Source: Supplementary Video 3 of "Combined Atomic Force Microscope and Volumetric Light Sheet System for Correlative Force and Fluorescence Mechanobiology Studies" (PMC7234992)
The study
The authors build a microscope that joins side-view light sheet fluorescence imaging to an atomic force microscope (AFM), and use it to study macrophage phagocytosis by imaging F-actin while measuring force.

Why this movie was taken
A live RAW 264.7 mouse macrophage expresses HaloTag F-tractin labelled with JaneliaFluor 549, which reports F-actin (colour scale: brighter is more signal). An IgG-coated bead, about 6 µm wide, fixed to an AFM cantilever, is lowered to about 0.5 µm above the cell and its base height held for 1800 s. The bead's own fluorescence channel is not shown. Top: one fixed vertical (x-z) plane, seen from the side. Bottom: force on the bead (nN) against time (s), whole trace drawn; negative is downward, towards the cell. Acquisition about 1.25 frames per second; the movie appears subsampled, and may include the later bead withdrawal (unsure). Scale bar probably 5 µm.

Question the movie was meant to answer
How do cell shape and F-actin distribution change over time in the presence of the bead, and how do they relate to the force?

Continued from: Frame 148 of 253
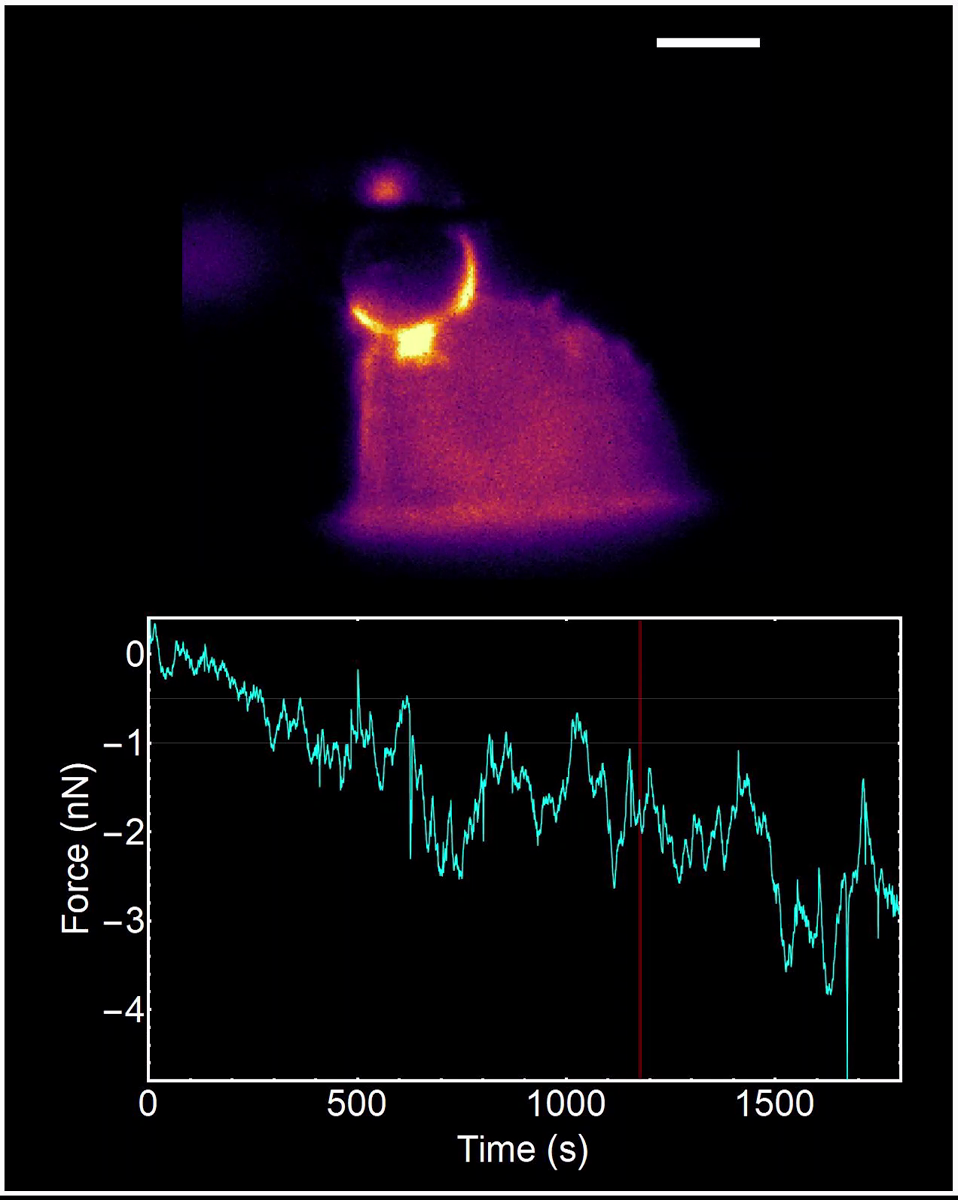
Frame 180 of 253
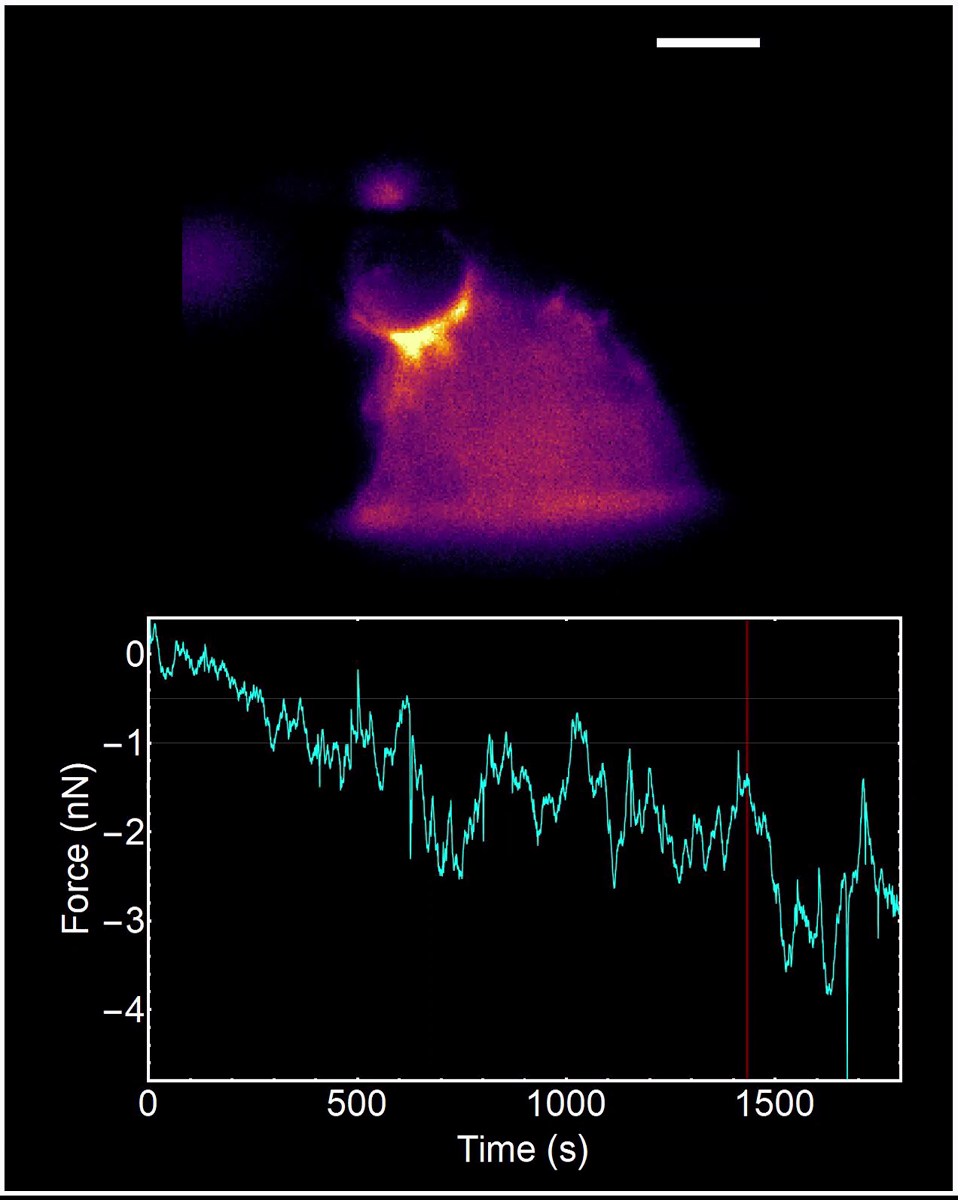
The macrophage keeps its grip on the bead but does not close the cup. The apical-side arm shortens by about 1.5 µm by 1215 s, then regrows almost to the cantilever near 1240, 1310 and 1355 s, dipping by about 1 µm in between, before a slower retraction to the end of the interval. The flank-side arm briefly rises as a faint extension, then loses most of its F-tractin. Actin turnover, myosin-driven retraction or obstruction by the cantilever could stop the arms advancing, though out-of-plane movement may contribute.

At the bead's base, the persistent F-actin block becomes an inward-pointing wedge by about 1270 s, as load reaches roughly −2.6 nN. That shape could reflect actomyosin tension linking the contact to the cell body. Near 1360–1380 s a thin actin loop encloses a dark pocket roughly 1.5 µm wide beside the wedge and then collapses, perhaps a transient vesicle or infolding. The flank cortex loses its straight actin line, bulges briefly, then pinches in below the cup. By 1435 s, F-actin spreads under the bead with a diffuse tail down the flank, while load has eased to about −1.4 nN. Meanwhile the base extends about 1.5 µm, ruffles and withdraws, and ruffling continues beyond the apex.

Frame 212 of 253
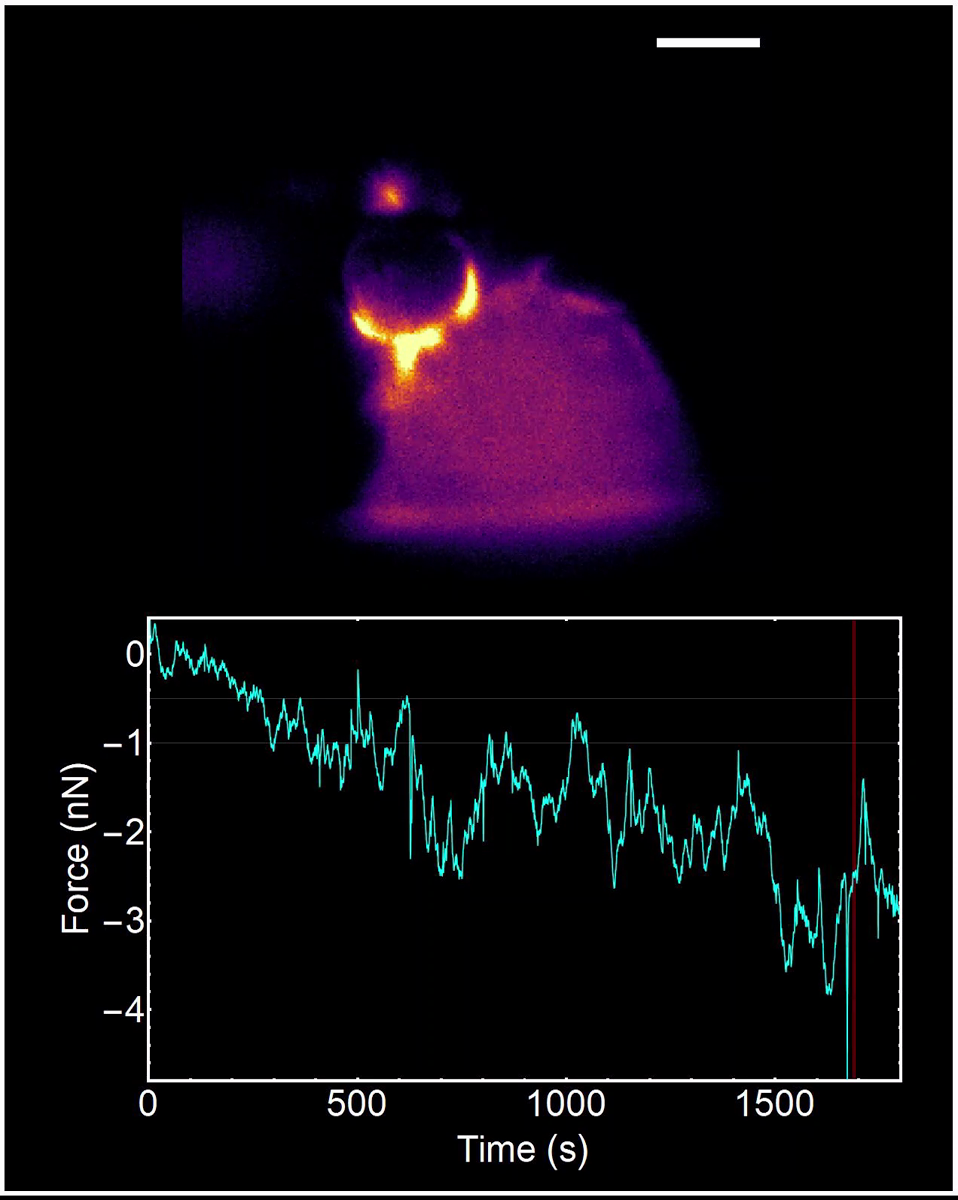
The macrophage rebuilds its phagocytic cup on both sides of the bead and pulls harder than before. A small flank bulge beside the actin tail subsides by about 1520 s. For only about 20 s, as load falls past −3 nN, a faint F-tractin streak with a brighter knot runs from below the wedge toward the base. It has dispersed by the time load reaches about −3.6 nN near 1530 s, so a lasting actin link to the substrate is not needed for that pull; the streak may be a passing cortical or ruffle structure.

The apical-side arm is lowest near 1560 s. By about 1605 s, F-actin has thickened along both sides of the cup, most strongly near the bead's equator on the apical side. Thinner, weaker arms continue toward the cantilever, so Arp2/3-driven assembly probably advances the membrane while denser actin behind it may bear tension. The cup remains open beneath the cantilever.

The first deep pull thus comes while the apical-side arm is short, but a second, near −3.8 nN, occurs with the cup well developed. Load then eases to about −2.5 nN while the dense F-actin persists, so myosin activity or bond slippage probably modulates the force. The seconds-long spike past −4.5 nN is too brief for remodelling and may be mechanical.

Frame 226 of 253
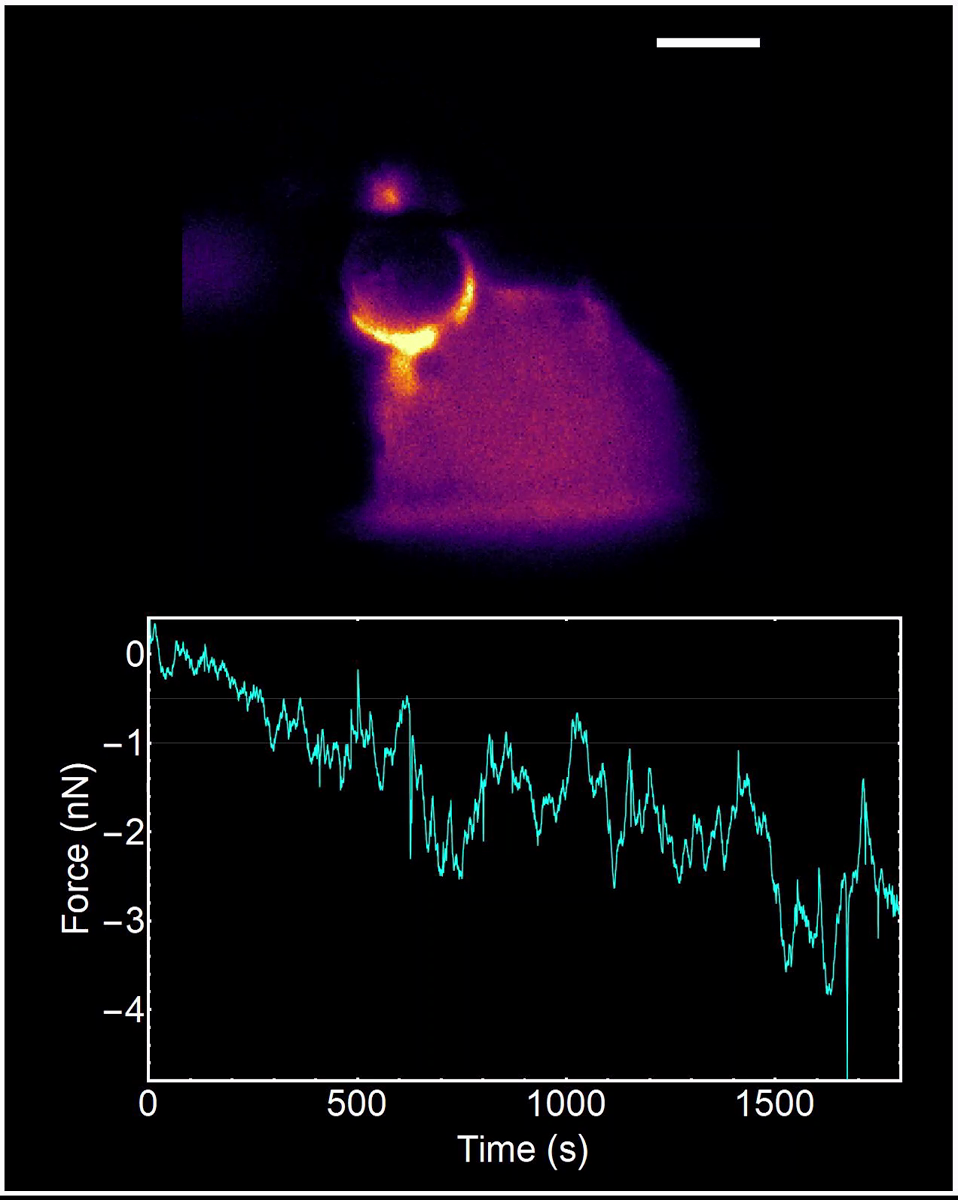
The macrophage holds its open cup to the end of the force recording while rearranging the actin that anchors it. By about 1710 s the wedge under the bead thins and load eases from about −2.5 to −1.4 nN. As load returns toward −2.7 nN, F-tractin extends as a tail down the flank, consistent with actomyosin re-tensioning the contact. The tail then shortens while load stays near −2.9 nN, and it never clearly reaches the base, so again pulling does not need an actin link to the substrate.

A second actin prong briefly outlines a dark space about 1.5 µm wide beside the tail, then fades. This could be a vesicle or an infolding, but uptake is unproven.

Along the bead, F-actin becomes more continuous beneath the flank side, while the thick apical-side band thins. The cup still does not close below the cantilever. The apical ruffle subsides and the basal margins move by less than about 0.5 µm, so the renewed pull needs little change in the footprint. No withdrawal of the bead is visible yet.

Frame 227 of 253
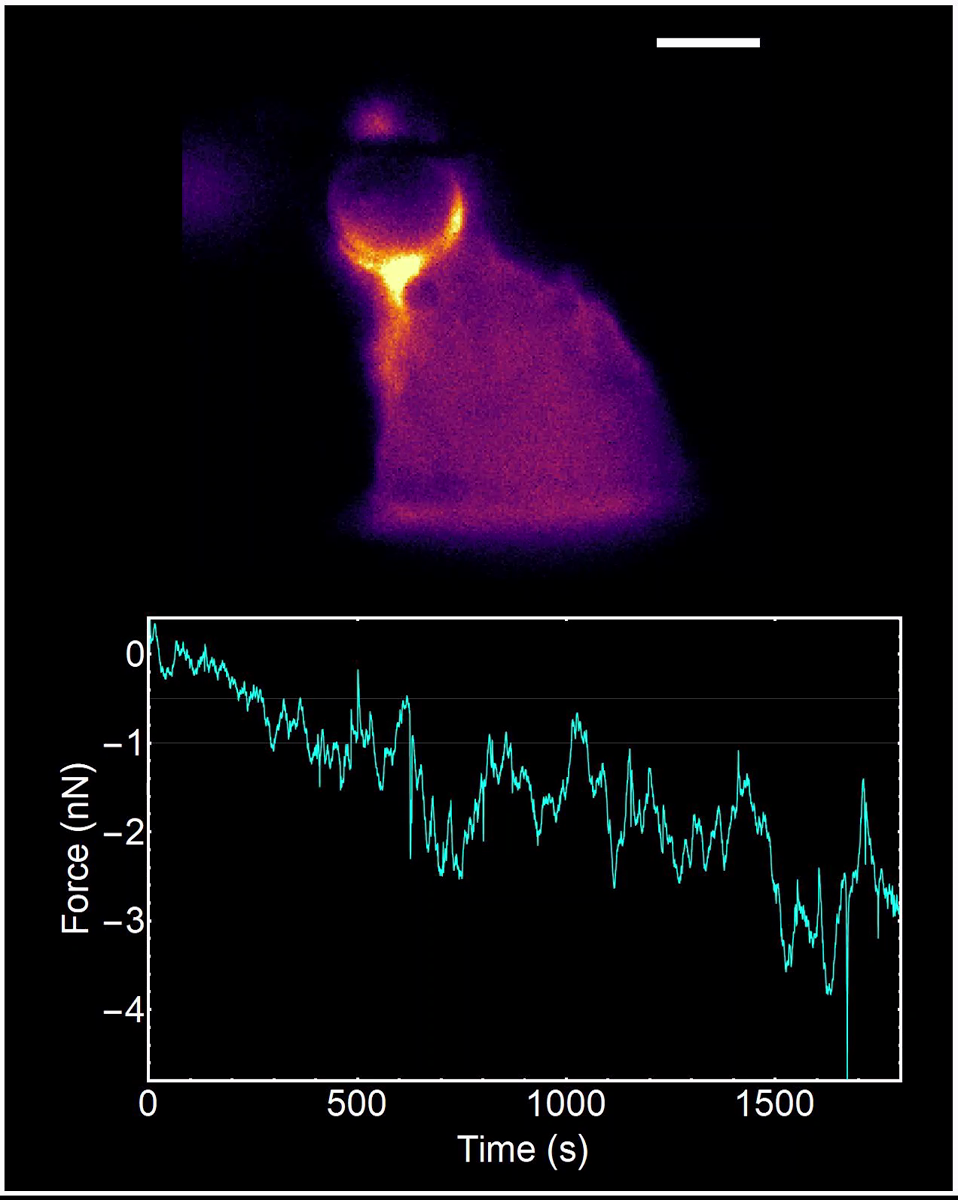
The cantilever has begun withdrawing the bead, and the macrophage stretches rather than letting go. The bead and its F-actin cup rise together by about 3.5 µm with no gap opening between them, while the basal footprint stays in place. Both the Fcγ receptor–IgG contact and the substrate adhesions therefore hold so far. The cell deforms between these two anchors: the bead side is drawn into a tapered neck, and the once flat top slopes up to the cup, while the far shoulder barely moves.

The F-tractin tail roughly doubles in length. Its upper end and the small dark space beside it travel with the bead, but its lower end stays about level, so it is probably a load-bearing link into the cell body being pulled taut, although new assembly could add to it. The cup remains open below the cantilever and its flank-side F-actin looks thicker. The force trace ended with the hold, so the detachment load cannot be read.

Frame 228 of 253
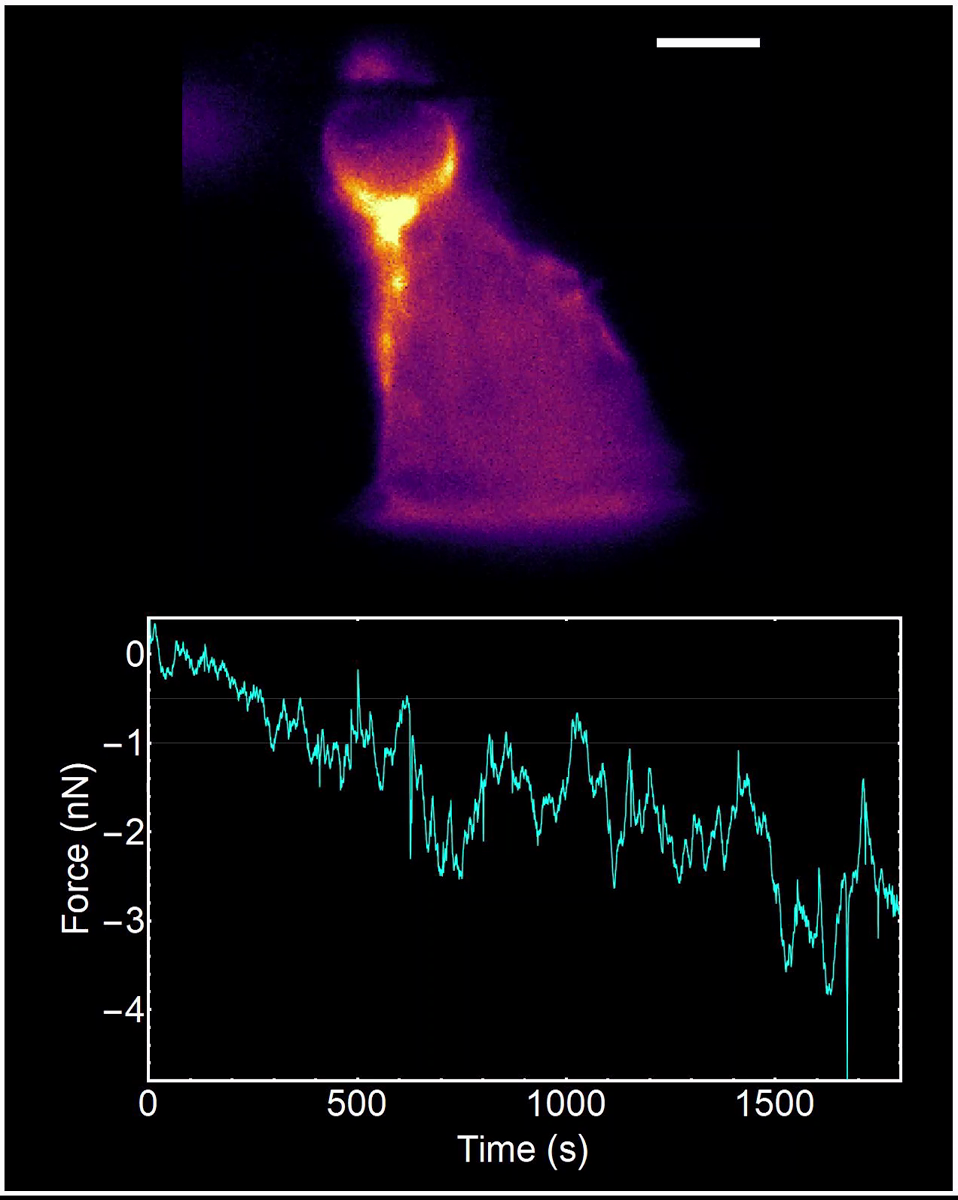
The macrophage still grips both anchors as the cantilever lifts the bead about another 2.7 µm, and it now carries the stretch through more of its body. The F-actin cup rises with the bead with no gap opening, and the footprint mostly stays put, its far edge drawing in only slightly. The far shoulder, which barely moved before, is now pulled up toward the bead, and the far flank slopes inward under short cortical F-tractin streaks.

The tail lengthens from roughly 4.5 to 7 µm with its lower end still level, but it also narrows, brightens and becomes beaded. Passive stretching alone should dilute its F-actin, so filaments are probably bundling along the load or being added, though lateral compaction or a shift into this plane could contribute. This strengthens the load-bearing reading. The small dark space is no longer visible; it may have been flattened or left the plane.

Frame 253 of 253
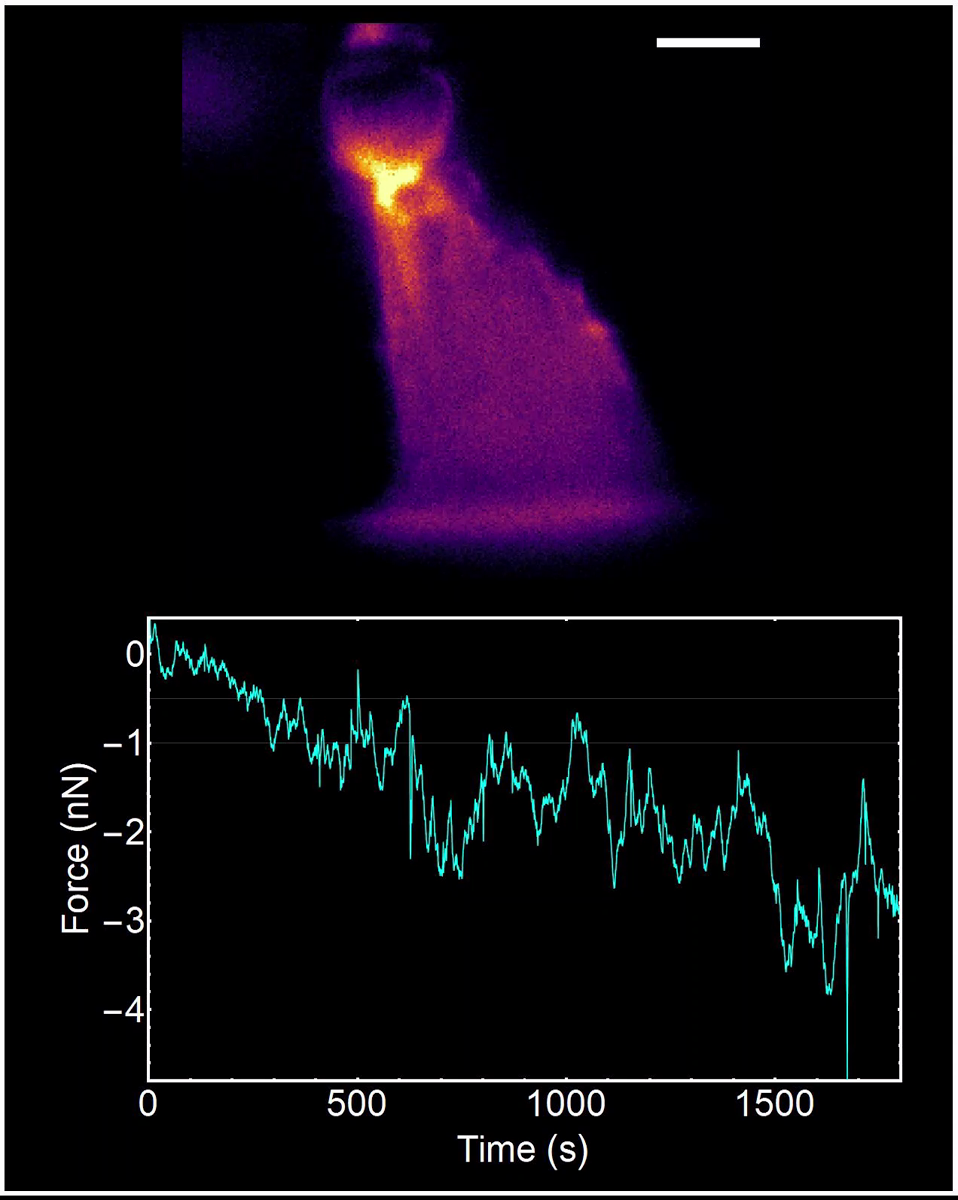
The macrophage holds bead and substrate to the end without rupture, but it dismantles the tail that had seemed to carry the load. The bead creeps up only another 2 µm or so, most of it in the first third of this stretch and ever more slowly. Withdrawal has therefore probably slowed or stopped, with the stretched cell yielding and letting the bent cantilever recoil, although the missing force data cannot prove it.

The beaded tail first becomes a continuous, straight cable. Its lower half then fades, re-forms within a few frames, and fades and brightens again before the cable splays, retreats upward and ends as a short diffuse streak. Its actin therefore turns over under stretch rather than simply being pulled out and snapping. Severing or disassembly finally wins, and because the cell still holds, the bundle is not indispensable; cortex and the rest of the cytoskeleton probably share the load. A flank bulge appears briefly as the tail breaks up, consistent with a bleb at locally weakened cortex.

F-tractin also fades along the cup walls, leaving faint outlines, and concentrates under the bead with a new side prong. The cell narrows above its persistent footprint, and no closure or uptake is seen.

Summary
The macrophage turned constitutive, ruffle-based actin turnover into a localised grip on the IgG-coated bead, but never closed its phagocytic cup in this plane. Until about 550 s, F-actin cycled between base, flank and apex, building and collapsing ruffles and macropinocytic-like folds while downward load slowly grew past −1 nN. The early apical ruffles rose to one side of the bead; the flank-side shoulder lay beneath it. A small U there closed over a dark pocket, and around 610–635 s an F-actin shelf and a ring about that pocket filled into a block at the contact, after which load reached about −2.5 nN. Arms outlining the bead were clear by 1140–1180 s, cycled up and down, were lowest near 1560 s and were rebuilt by 1605 s, with load near −3.8 nN around 1630 s.

In other work, macrophages first pull on IgG targets, most strongly at the cup base and by about 3 nN in total; Arp2/3 drives force generation throughout, and myosin II mainly helps close the cup (PMC8585483). Neither was imaged here. After the force trace ended at 1800 s, the rising bead drew the cell into a column, with bead and substrate contacts both holding. A beaded F-actin tail formed, became a cable, waned and re-formed, then broke up.

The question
The movie answers partly. Shape and F-actin change is clear: a dome with basal actin (frame 1), flank ruffles and a small U-shaped fold (frame 64), a contact block (frame 84), two-sided wrapping (frames 148 and 212), and stretching (frames 227–253).

The link to force is looser. Load became more negative overall as F-actin concentrated at the bead, and the cantilever signal sank by up to about 1 µm in step with it, consistent with real movement into the cell plus possible drift. But load was already growing around frame 28, before any visible cup, and eased sharply while flank actin was strong (frame 64). From frame 80 on, F-tractin around the bead showed no correlation with load (r about 0.1, with the brightest actin saturated). Deep pulls occurred before and after wrapping. Nor is pulling general: in a second cell of the study, an actin-rich cup coincided with an upward push of about 1.5 nN. One plane and no bead-free control leave cause, drift and out-of-plane contacts unresolved.

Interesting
1. Load swung by 1–2 nN over roughly 100–300 s while contact F-actin persisted, and the two did not track each other. Myosin cycles or bond slippage could modulate traction independently of actin amount. I am fairly sure of the mismatch, but unsure of its cause. Image F-actin volumetrically with a myosin II reporter, inhibit myosin, and use uncoated beads to measure drift.

2. During withdrawal, the actin tail lengthened, brightened into a beaded bundle, faded and re-formed, then dispersed without detachment (frames 227–253). Stretch may trigger bundling and turnover, followed by severing or stress relaxation. I am fairly sure of the sequence, but not of new assembly. Record force through withdrawal, photobleach the tail, and perturb formins, α-actinin or cofilin.

3. The cup advanced, retracted and regrew several times (frames 148–212), with dense actin behind thinner arms. An immovable target or the cantilever may stall closure; weak myosin II activity could too, since inhibiting it leaves cups stalled almost closed (PMC8585483). I am moderately sure of the cycling, less so of the stall. Compare free beads with fixed ones held at different clearances, using whole-cup volumes and a membrane marker.

